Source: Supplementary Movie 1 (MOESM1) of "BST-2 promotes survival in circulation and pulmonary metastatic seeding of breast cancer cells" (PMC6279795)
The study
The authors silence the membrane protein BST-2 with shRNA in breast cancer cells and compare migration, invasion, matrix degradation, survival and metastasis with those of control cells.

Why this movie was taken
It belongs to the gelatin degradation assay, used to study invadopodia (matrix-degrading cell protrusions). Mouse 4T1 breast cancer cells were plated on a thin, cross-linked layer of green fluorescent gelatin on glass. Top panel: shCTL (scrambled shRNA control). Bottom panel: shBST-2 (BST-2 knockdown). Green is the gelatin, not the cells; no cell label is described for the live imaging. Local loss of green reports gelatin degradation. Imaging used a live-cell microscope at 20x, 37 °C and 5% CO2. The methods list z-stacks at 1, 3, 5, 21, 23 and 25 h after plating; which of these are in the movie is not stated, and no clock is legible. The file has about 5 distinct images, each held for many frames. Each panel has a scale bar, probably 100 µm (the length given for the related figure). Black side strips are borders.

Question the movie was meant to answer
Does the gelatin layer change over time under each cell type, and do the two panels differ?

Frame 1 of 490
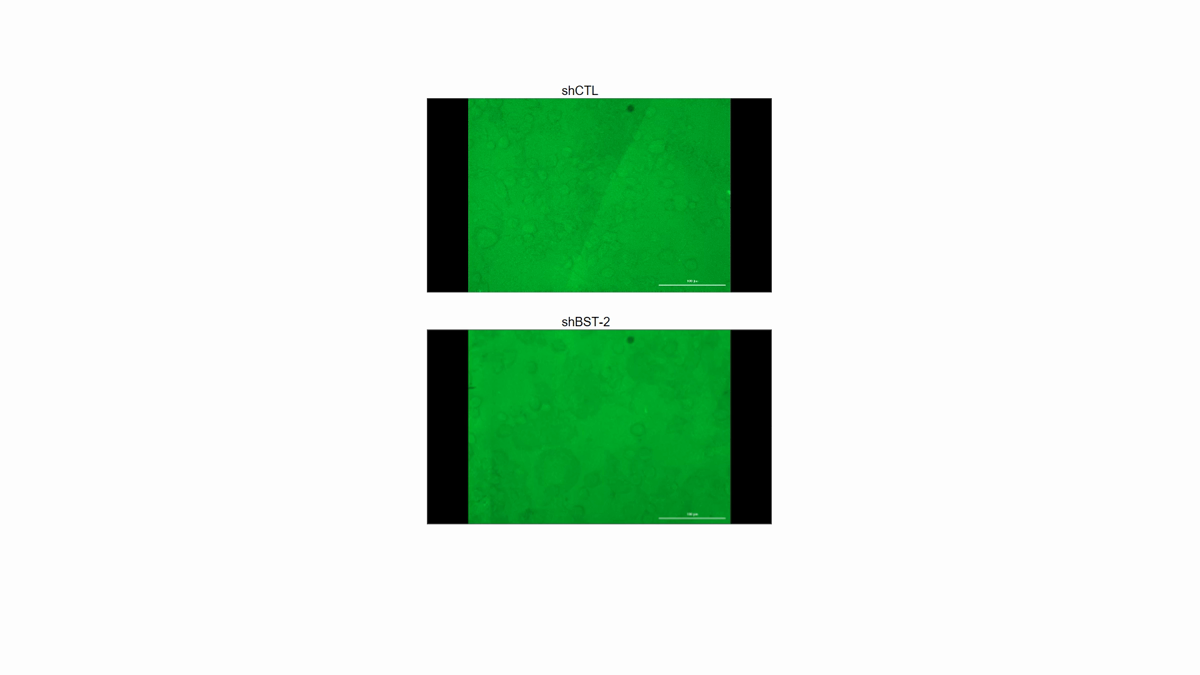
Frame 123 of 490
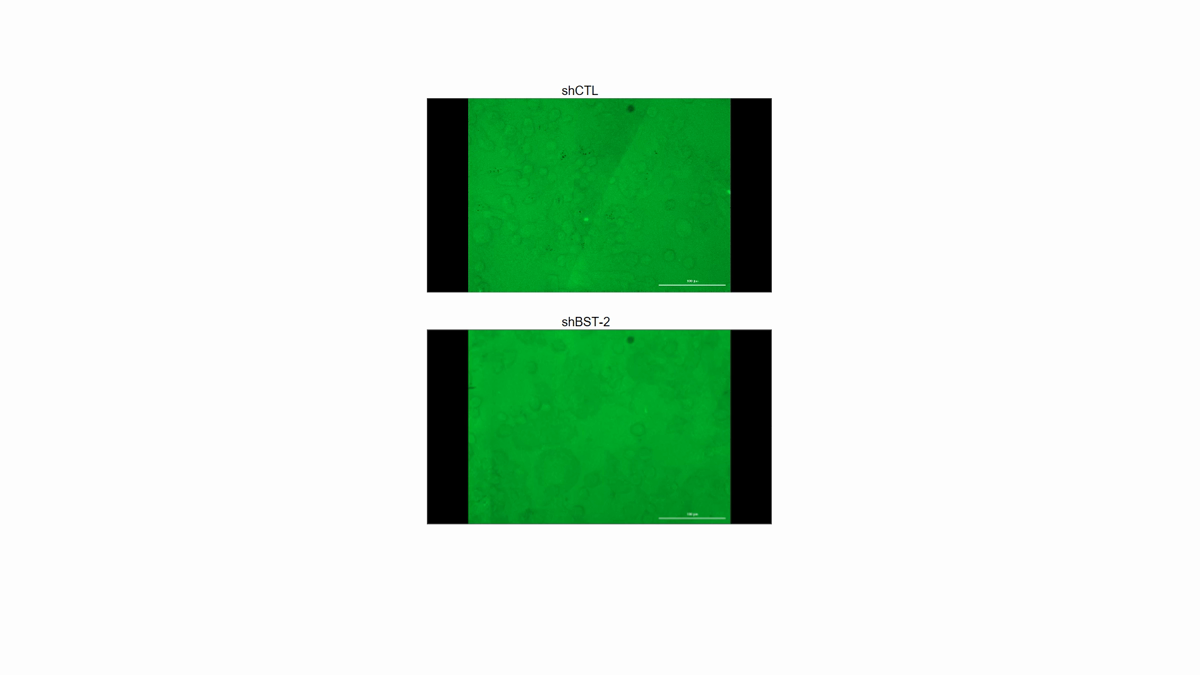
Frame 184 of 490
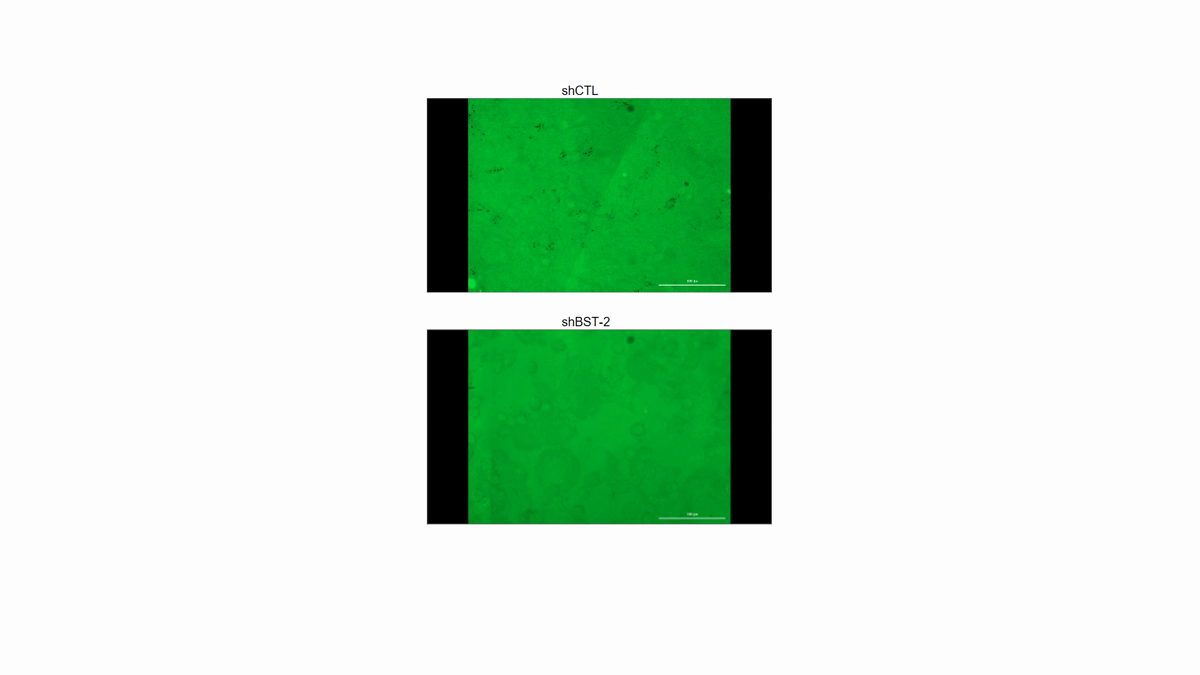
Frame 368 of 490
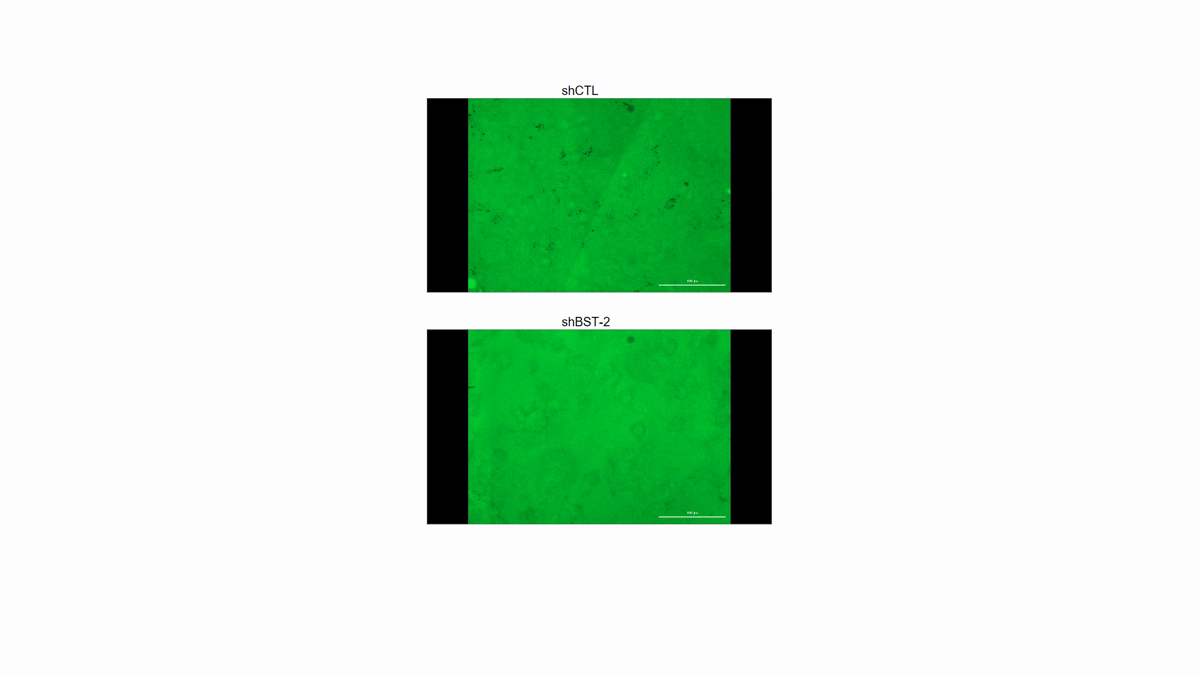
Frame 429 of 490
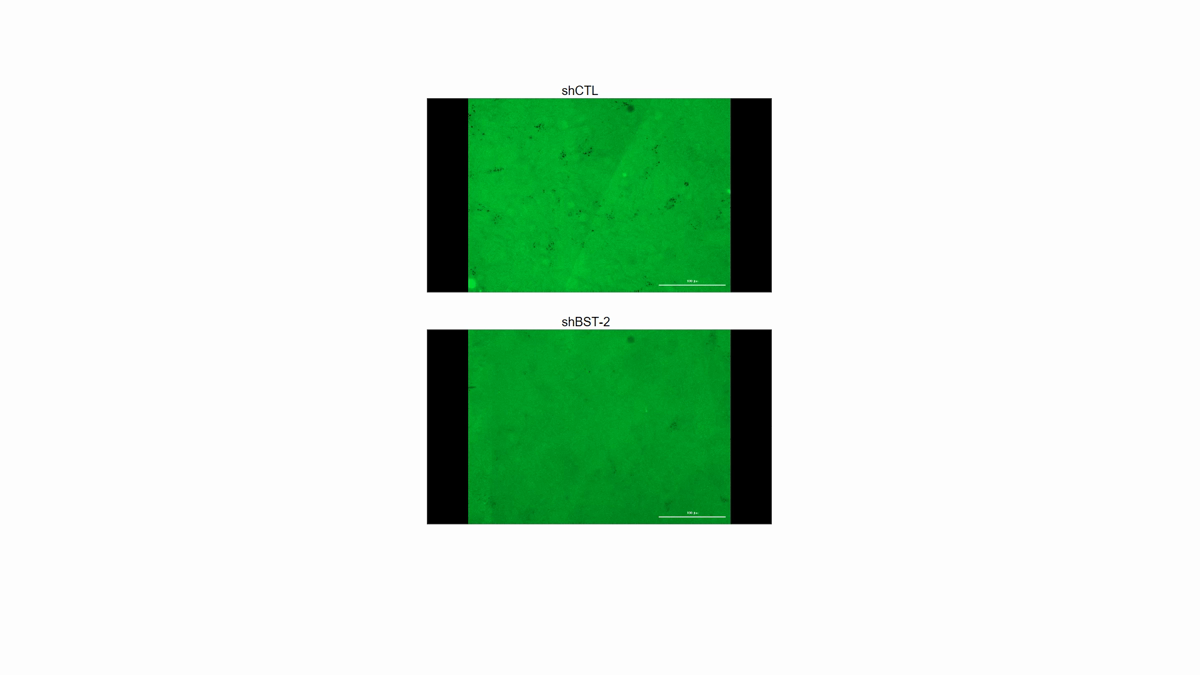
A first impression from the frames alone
BST-2-silenced cells digest less gelatin but leave hole clusters of similar grain, suggesting fewer digestion events rather than weaker ones. Seen: control film goes from no clear holes to about 25 multi-dot clusters (about 1.15% of the film). The knockdown film ends with about five clusters (about 0.25%), which resemble the smaller control clusters in dot size and grouping. Inference: if BST-2 loss only lowered protease activity at each invadopodium, many faint shallow dots would be expected. A few fairly normal clusters suggest fewer cells or contacts starting digestion, perhaps cells that kept BST-2. Limits: one field each, times not matched, apparently fewer outlines under shBST-2 at the start, and a focus change at the last image of each panel.

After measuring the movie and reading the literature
Fewer gelatin holes without BST-2; hole strength unresolved
In one field per condition, breast cancer cells with less BST-2 left fewer holes in a gelatin film, a drop the paper already reports, but the movie cannot tell whether fewer digestion sites start or each site digests less.

Breast cancer cells digest gelatin at invadopodia, leaving dark dots in a fluorescent film. The first reader saw few but normal-looking dot clusters under BST-2-silenced cells and proposed fewer digestion events rather than weaker ones. The tests that would decide this, holes per cell and the fraction of digesting cells, cannot be run: cells are unlabelled and there is one field per condition.

The reduction is seen. The control series plays first and the knockdown second. Supplemental Figure 1 labels these fields 1, 3, 5 and 21 h, so the end images are matched in time, contrary to the first reader. Control dots rise 14, 21, 68, 156; knockdown dots 7, 13, 15, 33. Area at 21 h is 1.38% against 0.26%.

'Similar grain' is half right. Dots per cluster are alike (5 vs 4), but in raw pixels knockdown clusters are shallower, 0.20 against 0.32, p=0.003. Yet a dark spot fixed at nearly the same place in both panels, presumably dirt in the optics, is also weaker in the knockdown's last image, 0.25 against 0.39, with unchanged width. That image appears compressed about 1.56-fold. After rescaling, median cluster depth no longer differs (p about 0.6), while dots (48 vs 127) and clusters (6 vs 18) stay fewer and the area ratio is about 0.5, near the half seen in the authors' 60 fields.

Rescaling does not rescue the finding's reading. The deepest control clusters have no knockdown match; random thinning of control clusters gives that in about 1% of draws. A true 30% loss of depth would be detected only about half the time, and the depth result changes with the assumed gain. Only one or two knockdown clusters look crisp on zoom. Fading the control image roughly reproduces the knockdown's raw dot number and area, because weak holes fall below threshold, so the expected 'many faint dots' is not a sound test. Fewer attached cells is a further rival: silenced 4T1 bind collagen and fibronectin less well (PMC4308845).

The paper reports the reduction, shows this field in Figure 5A, and says protrusions are fewer. Its lysate gelatinase falls 51% (Fig 4F), which fits weaker protease too. The nearest other paper, a 2025 knockout-and-rescue study, found less invadopodia area and less collagen cleavage per cell (PMC12287793). A 20x method for the missing split exists (PMC4103095).

Verdict: reduction confirmed in 1 of 1 field pair and already published; fewer versus weaker cannot be told. By-product: a caution about unequal display contrast.

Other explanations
1. Fewer sites of normal strength (the finding's reading). For: 6 vs 18 clusters with similar rescaled median depth; the paper reports fewer F-actin protrusions. Against: deepest clusters missing; raw thinning test near 0 of 20,000 draws. About 0.2.
2. Weaker digestion per site, weak holes falling below threshold. For: raw depths lower; multiplying control contrast by 0.35-0.4 (or 0.5 with mild blur) roughly gives the knockdown's raw dot number and area; lysate DQ-gelatinase 51% lower (Fig 4F). Against: fading alone leaves more clusters (17-21 vs 12) and lower upper-quartile depth (0.15-0.16 vs 0.18); a lysate test cannot separate per-site from per-cell. About 0.2.
3. Both, or delay. For: fewer and lacking the deepest; knockdown 21 h dot depth does not differ from control 5 h (raw p=0.58; rescaled p=0.21, 0.30, 0.67). Against: no later time in the movie; Fig 5B shows no catch-up by 25 h. About 0.35.
4. Fewer attached or surviving cells in the field. For: BST-2-silenced 4T1 adhere less to collagen and fibronectin (PMC4308845); silenced cells in Matrigel are less viable (Fig 4E); control outlines look more numerous at 1 h. Against: equal plating; PMC4308845 reports higher MTT viability of silenced 4T1 in 2D. Outlines could not be counted fairly. About 0.25, and may add to the others.
5. Defocus. Blurring the control 0.6-0.8 px makes the Mann-Whitney depth difference non-significant (p=0.09-0.9), but area stays 1.09-1.19%, so blur alone does not explain fewer holes.
6. Residual BST-2 in a subset of cells: untestable here.

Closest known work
Nearest: PMC6279795 (source, opened): same assay, same fields, same reduction, as area only. 
PMC12287793 (opened; 2025): BST-2/tetherin knockout MDA-MB-231 degrade less gelatin at 5 h; collagen cleavage per cell and the cell area covered by invadopodia fall and are restored by rescue; tetherin retains MT1-MMP-bearing exosomes at the surface. Same direction; differs in cell line, knockout, and no hole depth or cluster grain reported in the passages read. It fits both fewer invadopodia and less protease at the cell. 
PMC4308845 (passages opened): BST-2-silenced 4T1 adhere less to collagen and fibronectin; no gelatin degradation seen in the passages read. 
PMC4103095 (passages opened): 20x live method separating percentage of degrading cells from area and rate per degrading cell; the decomposition needed here, done with inhibitors. 
PMC5746378 (passages opened): BST-2 and motility; no gelatin or invadopodia passage returned. 
Others seen only in search lists. 
Left as new: no biological result; only the untested split between fewer and weaker sites, and the note that display contrast differs between panels.

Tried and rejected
A check used the wrong panel rows and crashed; its numbers and the cropped views were not used for measurement. A check crashed partway; rerun as a check. I first read raw depth (p=0.003) as weaker sites; the fixed-spot calibration weakened that, and a check showed that the calibrated null has low power and that the deepest clusters are still missing, so neither reading is kept. My earlier statement that rescaled knockdown dots are deeper than control 5 h dots is withdrawn: the difference is not significant. Rescaling assumes spot and holes were compressed alike, likely for an image-level offset but unproven; gains below about 1.4 give a borderline depth difference (p=0.046-0.063 at 1.0-1.2). Pure-fade and thinning models are not decisive. Cell counting was abandoned: outlines differ in focus between panels.

